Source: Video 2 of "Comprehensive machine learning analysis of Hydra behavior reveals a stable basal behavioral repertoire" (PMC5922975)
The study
The authors film freely behaving Hydra polyps, extract motion and shape features from the videos, and train classifiers and use unsupervised embedding to identify and quantify behaviors, including under different conditions and in two species.

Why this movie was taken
It is one of a set of example clips, each illustrating one of the behavior types that the authors identified by eye and used to annotate their video dataset. A single Hydra vulgaris polyp (AEP strain) moves freely in a plastic petri dish (3.5 cm in the dataset methods) under a widefield dissecting microscope. Lighting from the side makes the animal bright on a dark background; there is no fluorescent marker, and the caption mentions no chemical treatment. The animal has a body column, with tentacles at the mouth end and a foot at the other end. Single panel, recorded at 5 Hz and accelerated 20-fold; the printed clock runs from 0.0 to 53.2 s, about 0.66 s between frames. No scale bar is given.

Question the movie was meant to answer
What does the undisturbed polyp do over this period, which parts of it move or change shape, and how?

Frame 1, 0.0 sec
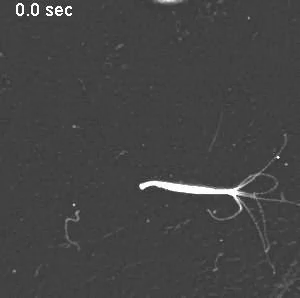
The Hydra polyp is a hollow tube of two epithelial layers on either side of an elastic matrix, the mesoglea, and its epithelial cells are also its muscle. From other work, ectodermal cells carry fibres running along the body and shorten it (PMC7452734), while endodermal fibres run mainly around it and narrow it, lengthening the animal against the water in its gut. Diffuse nerve nets coordinate these cells without a brain, and in the tentacles nerve cells are reported only in the ectoderm (PMC10942621). The tentacles are extensions of the same two layers, armed with nematocytes for catching prey, and the basal disc of the foot secretes adhesive. With no stimulus mentioned, the movie asks what this system does spontaneously, and whether column, foot and tentacles act together or separately.

At the start the polyp is extended: its column is long and slender and almost straight, with a short bend near the foot, which probably holds the dish. Six thin tentacles fan out from the mouth end: one outstretched, one looped back so that its tip rests near the mouth, one long axial tentacle whose end leaves the field, two trailing tentacles (one straight, one bowed), and one hooked back toward the foot. Those visible to the tip are longer than half the column, so their longitudinal muscle is probably largely relaxed. Their beaded texture probably reflects clusters of nematocyte-bearing battery cells. The hook and the loop suggest shortening along one side, though a single frame cannot separate active bending from passive drift.

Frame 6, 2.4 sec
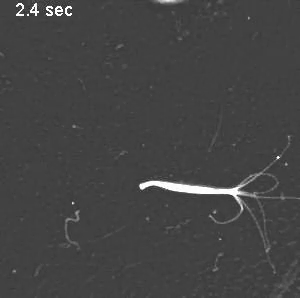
The polyp holds its column still while individual tentacles make small, separate movements. The column keeps its length, width and bend near the foot, so neither muscle layer is visibly changing its net tension there, and the foot stays in place, which fits attachment.

Over these 2.4 s the hooked tentacle's tip swings slightly away from the column, the axial tentacle sweeps sideways and straightens, and the outstretched tentacle beside the loop shifts its tip outward as its curve flattens. The loop itself barely moves. The movements are gradual, with no sudden shortening.

The tentacles move in different directions, and the hooked one moves roughly against the slight drift of nearby particles, so a single water current is a poor explanation. Local changes in longitudinal muscle tension on one side of each tentacle are more likely, though elastic recoil or small eddies could contribute. This favours active bending over the passive drift left open earlier, and suggests that tentacles can be driven without recruiting the column.

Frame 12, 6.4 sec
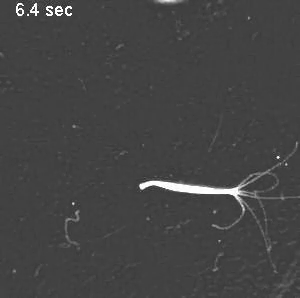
The polyp keeps swaying single tentacles while its column and foot hold their shape and position, so the activity remains confined to the tentacles. The hooked tentacle gradually opens: its bend widens and its tip moves further from the column. The outstretched tentacle swings toward the body axis and straightens over most of its length, keeping a slight bend at its tip. Its reach barely changes, so this is mainly reorientation rather than extension. The loop and trailing tentacles shift only slightly.

Both larger movements continue earlier trends over several seconds without a jerk. Slow relaxation of longitudinal fibres on the inside of a curve, with elastic recoil from the mesoglea, would probably suffice, although contraction on the opposite side is possible.

A loose particle now drifts roughly the same way as the hooked tip, so the earlier opposite-drift argument does not hold here. The tip travels several times farther, however, making simple carriage by that flow less likely.

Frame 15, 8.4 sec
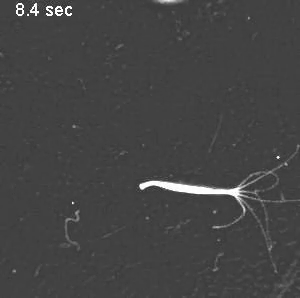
The polyp keeps its activity within the tentacles, and the hooked one now changes shape more than position. Its end, which had curled back toward the column, flattens smoothly over about 2 s, while the bend nearer its base stays and the tip shifts only slightly. Bending tension is therefore probably regulated segment by segment along a tentacle: longitudinal fibres on the inside of the distal curve may be relaxing while tension nearer the base persists. Passive recoil of the mesoglea could produce the same flattening.

The axial tentacle bows sideways toward the hooked one, and the outstretched tentacle continues its small swing toward the body axis. All three movements lean the same way, so they give less evidence of independent control than before, but a nearby loose particle drifts slightly the opposite way, which argues against simple carriage by that local flow. The loop, column and foot hold still, so no whole-body contraction accompanies this swaying.

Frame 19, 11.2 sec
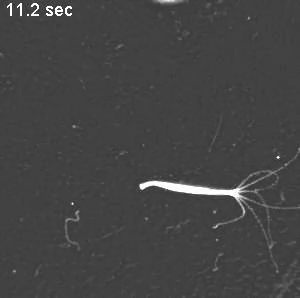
The polyp is now bending one tentacle in opposite directions along its length. The formerly hooked tentacle first straightens its outer half, and then its last short stretch turns away from the column, reversing its earlier curl, while the bend nearer its base tightens into a sharp elbow. Elastic recoil alone should straighten a curve but not reverse it, so this weakens the earlier suggestion that inner-side relaxation would suffice. Longitudinal fibres on the outer side near the tip probably contract while those on the inside of the elbow hold or increase tension. However, the tip itself stays almost in place as the middle moves toward the column, so a tip briefly caught on the dish could also produce the S-shape.

The axial tentacle keeps bowing smoothly toward the hooked one, and the outstretched tentacle curves more strongly near its end. The column and foot keep their shape, so the tentacles are still moving without a body contraction.

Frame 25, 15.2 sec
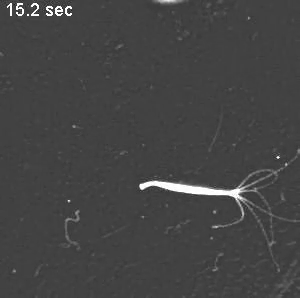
The polyp undoes the opposing bends in its hooked tentacle unequally. The reversed tip straightens, mostly in the last 1 to 2 s, while the elbow softens only slightly and shifts a little outward along the tentacle. Whatever held the reversed tip was therefore temporary. The longitudinal fibres there probably lose tension, letting the mesoglea recoil, while inward-side tension at the elbow largely persists. The tip stays almost in place without springing free, so a brief catch on the dish is neither confirmed nor excluded.

Meanwhile the axial tentacle keeps sweeping toward the hooked one at a fairly steady pace, by about 9° near its base and 13° farther out, so it turns from the base as well as bending. Loose particles drift footward and slightly the opposite way sideways, so carriage by that flow is unlikely. Sustained, graded shortening along one side, beginning close to the mouth, fits better. The outstretched tentacle, which has been turning in the same sense, comes almost to rest. The loop narrows slightly and the bowed trailing tentacle bows outward. The column keeps its length and the foot its place, so tentacles can bend without a body contraction.

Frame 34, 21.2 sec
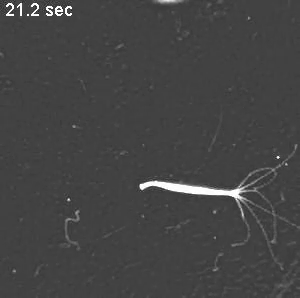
The polyp unbends its hooked tentacle from the base outward. The half nearest the mouth straightens while the bend moves toward the tip, and the tip swings away from the column, fastest after about 19 s. Longitudinal fibres on the inside of the curve are probably relaxing in sequence, nearest the base first, while the last segment keeps its tension. The tentacle also looks thinner and about 13% longer, which fits relaxation, although tilt out of the focal plane could change its apparent length. The tip now sweeps freely, so any earlier catch on the dish no longer holds it.

A particle beside the tip drifts the same way during the fastest phase, but much less far; water dragged by the tentacle could explain this, as could a weak current. The axial tentacle straightens, reaches the end of its swing toward the hooked side at about 19 s, and starts back. The outstretched tentacle had already reversed at about 16 s and now bends away from the body axis. Two neighbours thus turn round within a few seconds of each other, and the hooked tip's sweep is in the same rotational sense as their return. The column neither shortens nor lets go with its foot.

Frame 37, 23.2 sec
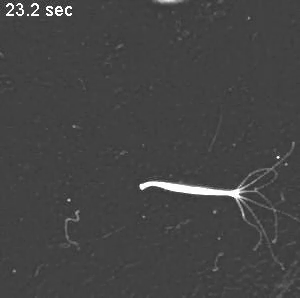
The polyp now bends the formerly hooked tentacle near its base while unbending its tip. The part next to the mouth holds its direction, but just beyond it a new kink forms and throws the outer half away from the column. Meanwhile the tight distal bend opens into a shallow curve, so the tension held there last time is now probably falling.

Recoil could straighten the tip, but it should not create a bend in the opposite sense. Longitudinal fibres on the outward side, just beyond the base, are therefore probably contracting. Because the tip sweeps freely this time, an S-shape does not require a caught tip, which strengthens the case for local muscle control.

A loose particle nearby drifts the same way but far less. The outstretched tentacle's tip meanwhile moves slightly footward, opposite to this sweep, so one uniform current explains the motion poorly. The long axial tentacle, which had swung well off the body axis, moves back toward it by about 6°. Seen about the mouth, these three tentacles turn in the same rotational sense, so the movements may be linked. The column and foot still show no contraction.

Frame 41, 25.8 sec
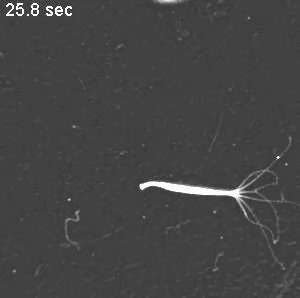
The polyp carries its formerly hooked tentacle further away from the column, and the long axial tentacle turns in the same rotational sense until it lies almost along the body axis. The first keeps its outward bend near the base while its outer half sweeps across the straight trailing tentacle, and its tip ends up overlapping the tip of the bowed trailing tentacle. Sustained shortening of longitudinal fibres on the outward side would explain this continued swing. The crossed tentacle does not move, and a loose particle near the swinging tip drifts the same way but much less far, so a shared current is unlikely.

Neither tentacle recoils where the tips overlap. They may lie at different depths, so contact, and any response to it, cannot be judged.

The loop's rounded end sharpens into a corner while its tip holds still, probably through local bending, though a held tip could contribute. The outstretched tentacle's tip continues footward, again turning in the shared sense. The column and foot stay unchanged, so several tentacles can move together without a body contraction.

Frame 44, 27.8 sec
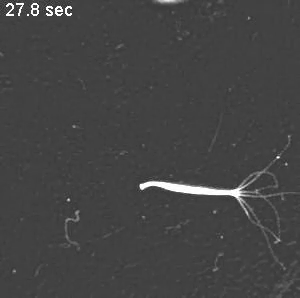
The polyp swings its long axial tentacle past the body axis. It turns steadily in the same rotational sense, and its slight bend reverses so that the outer part now curves away from the formerly hooked tentacle. Longitudinal fibres on the leading side are probably shortening. It sweeps across a small fixed fragment without moving it, so the two probably lie at different depths.

The formerly hooked tentacle's tip nearly stops swinging as its outer half straightens, keeping the bend near its base. The bowed trailing tentacle's outer part straightens too, and their overlapping tips shift slightly outward together. This weakly favours contact, perhaps with one tip tugging the other, but similar relaxation in two tentacles at different depths could look the same. Neither recoils, and the mouth does not visibly respond.

The loop's corner and the outstretched tentacle's tip move only slightly. The column keeps its length and the foot its hold, so the motion remains tentacle swaying without a body contraction.

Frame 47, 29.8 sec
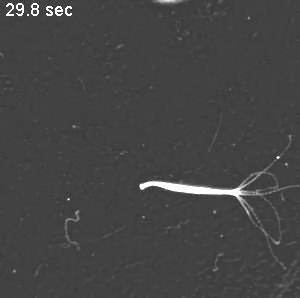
The polyp keeps swinging its long tentacle in the same rotational sense, and that tentacle now forms a shallow S. It turns by nearly the same amount close to the mouth as farther out, about 5 to 6°, and slows near its base as its outer part reaches the loop's corner. Longitudinal fibres probably stay shortened on the leading side, including near the base. Loose particles drift the same way but much less, so a weak current could help but is unlikely to account for the whole swing. The loop's corner shifts only slightly, and its tip stays put, so the crossing gives no clear sign of contact.

The outstretched tentacle has just passed the end of its swing and turns slightly back toward the body axis. The formerly hooked tentacle softens the bend near its base, probably as outward-side tension falls. Its tip and the bowed trailing tentacle's tip shift together slightly, against the particle drift, and their crossed ends now merge into a rounded end. This strengthens the case for contact or adhesion a little, although overlap at different depths remains possible. Neither tentacle recoils. The column and foot hold their shape, so no body contraction accompanies the swaying.

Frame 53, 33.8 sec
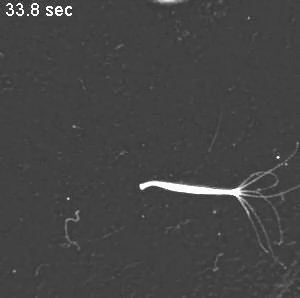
The polyp reverses the swing of its formerly hooked tentacle, which peels away from the bowed trailing tentacle's tip after about 31 s and sweeps back across the straight trailing tentacle to the column side. The tips part without a snap, and the bowed tentacle's tip stays nearly in place. Strong adhesion now looks less likely, and the rounded end in the last note was probably mostly overlap. Falling outward-side tension plus mesoglea recoil could begin the return, with inward-side fibres perhaps contracting too.

The outstretched tentacle, which turned round at about 28 s, moves some 7° toward the body axis with little change in reach. The long tentacle bows away from the loop near its base, replacing its S with a single curve, and its outer part also reverses at about 31 to 32 s. All three now turn in one rotational sense, opposite to the sense they shared at about 21 to 28 s. A loose particle drifts footward with the returning tip but only a few times less than its width of travel would need, and the outstretched tip moves away from the foot, so one uniform current explains them poorly; a swirl stirred by the tentacles remains possible. The loop's corner rounds while its tip stays put, suggesting local relaxation. The column and foot show no contraction.

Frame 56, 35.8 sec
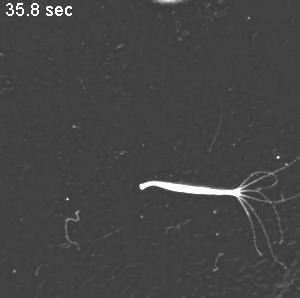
The polyp continues the reversed swings begun earlier, in three tentacles that turn in the same rotational sense. The formerly hooked tentacle pulls clear of the straight trailing one: its base hardly turns while its outer half moves steadily footward, which fits inward-side longitudinal tension beyond the base. Its last stretch still points away from the column, so the tip may be lagging against water drag or bending locally the other way.

The outstretched tentacle keeps turning toward the body axis and straightens its outer curve, but its tip has left the field, so its reach can no longer be judged. The long tentacle moves away from the loop as its bow deepens and crosses farther along the bowed trailing tentacle, whose tip stays put.

Loose particles creep slightly footward, while the outstretched and long tentacles move mainly sideways, so simple carriage is unlikely. The shared rotation could be coordination or coincidence, but this is the second time these three have turned together. The column and foot show no contraction.

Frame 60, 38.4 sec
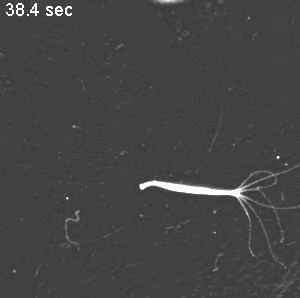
The polyp continues its shared turn: the formerly hooked, outstretched and long tentacles all keep swinging in the same rotational sense, slowly and without a jerk. The formerly hooked tentacle moves its outer half footward at a steady pace and bends more tightly beyond its base, which fits sustained longitudinal tension on its inward side. Its tip still trails outward. A loose particle drifts footward too, but less than half as far, so weak flow may contribute.

The outstretched tentacle swings clear of a particle that never moves during the clip. That particle is probably stuck to the dish, so it shows that the tentacle did not drag it but says nothing about the water.

The bowed trailing tentacle now flattens its outer curve and tip curl, while a sharper corner forms near its base, where it meets the loop's stationary tip. Local bending or contact between them could explain this. The bend near the foot only looks sharper because a particle reaches its outer edge; its inner edge is unchanged, the column keeps its length and the foot its place.

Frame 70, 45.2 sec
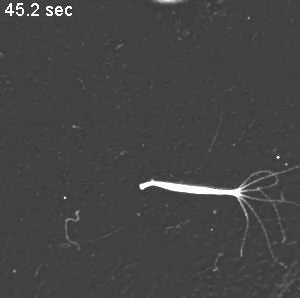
The polyp brings its shared turn to an end and begins the next reversal. The long and outstretched tentacles stop within about a second of each other, near 41 s. The long tentacle straightens, then turns back toward the body axis from about 42 s, reaching about 6° per second at the end, which fits tension switching sides. The outstretched tentacle holds until about 44 s and then starts back in the same sense.

The formerly hooked tentacle keeps sweeping footward, then slows, and its lagging tip straightens and curves footward into one smooth arc. Inward-side longitudinal tension probably now reaches the tip, although reduced water drag as the swing slows could also let it catch up. A loose particle drifts the same way but only about a quarter as far. The loop and bowed trailing tentacle shift only slightly.

The near-simultaneous stop, followed by staggered starts, suggests tentacles that are loosely coupled rather than fully independent, though shared water motion could do the same. The bend near the foot keeps its shape beneath the particle on its edge. The column neither shortens nor narrows.

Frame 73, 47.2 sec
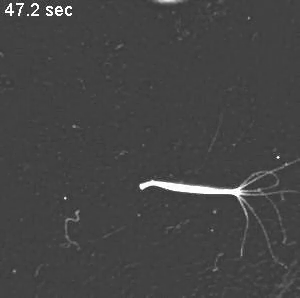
The polyp shifts its activity from the tentacle that was sweeping footward, which has now stopped in its smooth arc, to the long and outstretched tentacles. The long tentacle carries on its reversed swing at about 6° per second, through the body axis and toward the loop. Its base turns as well, and its outer part changes from a shallow footward droop to a slight curve toward the loop, so longitudinal tension has probably built up on the leading side. It recrosses the small fixed fragment without displacing it.

The outstretched tentacle straightens its bow and turns away from the body axis, continuing its reversal. Relaxation with mesoglea recoil could explain the straightening, while the new turn may need some opposite-side tension.

The two tentacles turn in the same rotational sense while the others hold or, like the bowed trailing tentacle, curve slightly more. Loose particles barely move, arguing against a current. Any coordination is therefore partial, but this is the second time these two have swung in this sense together, after about 21 to 28 s. The column shows no contraction; its oral end only tilts with the swing by well under a tenth of the column's width.

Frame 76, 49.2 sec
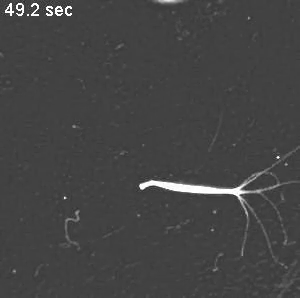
The polyp keeps two tentacles turning in the same rotational sense, but they follow different time courses. The long tentacle swings toward the loop, from its base outward, slowing from about 6° to 3.5° per second, until it overlies the loop's returning limb. It keeps a shallow S, so longitudinal tension probably persists on its leading side near the base while the outer part lags or bends the other way. The loop's rounded end stays in place, giving no sign of contact.

The outstretched tentacle turns away from the body axis at its highest speed, about 3.4° per second near 48 s. Its base turns less than its outer part, leaving the visible length almost straight. Recoil alone should slow as the bend is spent, but the speed stays nearly constant, which weakly favours added tension on the leading side. It slides off a particle that is probably stuck to the dish without being held, so there is no sign of adhesion there.

The other tentacles barely move, and the column keeps its length and the foot its place, so this partial coordination still involves no body contraction.

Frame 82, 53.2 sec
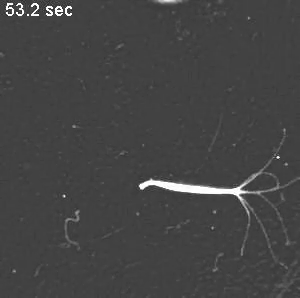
The polyp ends the clip still swaying its tentacles, with the outstretched one bending past straight. This tentacle keeps turning away from the body axis, bringing its tip back into the field, and its outer half curves toward the leading side as the swing slows almost to a stop. Because recoil should stop at straight, longitudinal fibres on that side are probably shortening. It crosses a bright particle without moving it, but that particle is fixed throughout and probably stuck to the dish.

The long tentacle's outer part rises, replacing the shallow S with a single curve toward the loop, probably as lagging distal bending catches up. It reaches the end of its swing at about 51 to 52 s and begins to turn back. The formerly hooked tentacle bends slightly more near its base, while the bowed trailing tentacle's tip shifts slightly outward.

Across all 53 s, the outstretched and long tentacles swing back and forth about twice, each cycle lasting roughly 20 to 26 s, with the outstretched one leading by about 2 s. The column keeps its length and the foot its place; only the oral end rocks with the swing, by about 1°. This fits local muscle control with loose coupling between tentacles and no whole-body contraction, though the nerve activity behind it is not visible and water stirred by the crown could help to link them.

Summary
Hydra moves with epithelial muscle cells. From other work, ectodermal fibres shorten the column or a tentacle, endodermal fibres narrow it, the mesoglea recoils, and nerve nets coordinate them. Here the polyp stayed extended and held its foot in place for 53 s while its six tentacles swayed slowly. One hooked tentacle opened (0–8 s), formed an elbow with a reversed tip (11.2 s), straightened that tip (15 s), then swung away from the column and overlapped the tip of the bowed trailing tentacle (about 26–30 s). It parted after about 31 s, swept footward, and rested in a smooth arc by 47 s. The long axial tentacle and the outstretched one swung back and forth about twice, in cycles of roughly 20–26 s, usually turning in the same sense, with the outstretched one leading by about 2 s. The hooked tentacle joined them at about 21–26 s and 31–40 s. The loop and trailing tentacles moved little. Reversed curves, and loose particles that travelled much less far than the tentacles, suggest graded one-sided contraction, probably with mesoglea recoil. Muscle and nerve activity were not imaged.

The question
The movie answers clearly what moves: the undisturbed polyp sways its tentacles, bending, straightening and reorienting them, several of them in a shared back-and-forth rhythm, without contracting its body. The hooked tentacle shows the bending best at 0.0, 11.2, 27.8, 38.4 and 53.2 s, and the long and outstretched tentacles show the rhythm, turning round near 16–19, 28–32 and 41 s. Column length varies by less than 1% and the foot stays in place; the oral end only rocks by about 1° with the swing. The apparent sharpening of the bend near the foot is a particle on its edge. The frames show no feeding, detachment or locomotion. How the tentacles move is answered only partly. Motion is gradual, and active bending fits best, but recoil, flow and tilt in depth cannot be fully excluded. Several bright particles are stuck in place and cannot report flow, while the loose ones reverse with the tentacles, less so farther away, as expected if the tentacles stir the water. One animal over 53 s cannot show how typical this is.

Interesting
1. One tentacle held opposite bends (11.2 s, and near 23 s with a freely sweeping tip). Muscle may be controlled in segments along a tentacle. I am moderately confident, since the tip could have been caught at 11.2 s. Calcium imaging of epithelial muscle and tentacle neurons could test whether opposite sides activate.

2. The outstretched and long tentacles, and the base of the hooked one, swung with similar timing, each following the last by about 2 s. The nerve net near the mouth might loosely couple neighbouring tentacles, or the rocking oral end or stirred water could link them. I am confident of the shared timing but not of its cause, because only about two cycles were filmed and the trailing tentacles did not join in. Nerve-free polyps reportedly still bend their tentacles (PMC10770230), so long recordings with tracer beads could ask whether the bending survives without nerves but the shared timing is lost.

3. One tentacle kept its loop throughout, its tip near the mouth end, while others moved. The pose could reflect sustained muscle tension, a stuck tip, or slow tissue mechanics. I am confident that it persists but unsure why. Side-view imaging would reveal attachment, and a muscle relaxant would show whether the loop needs active tension.

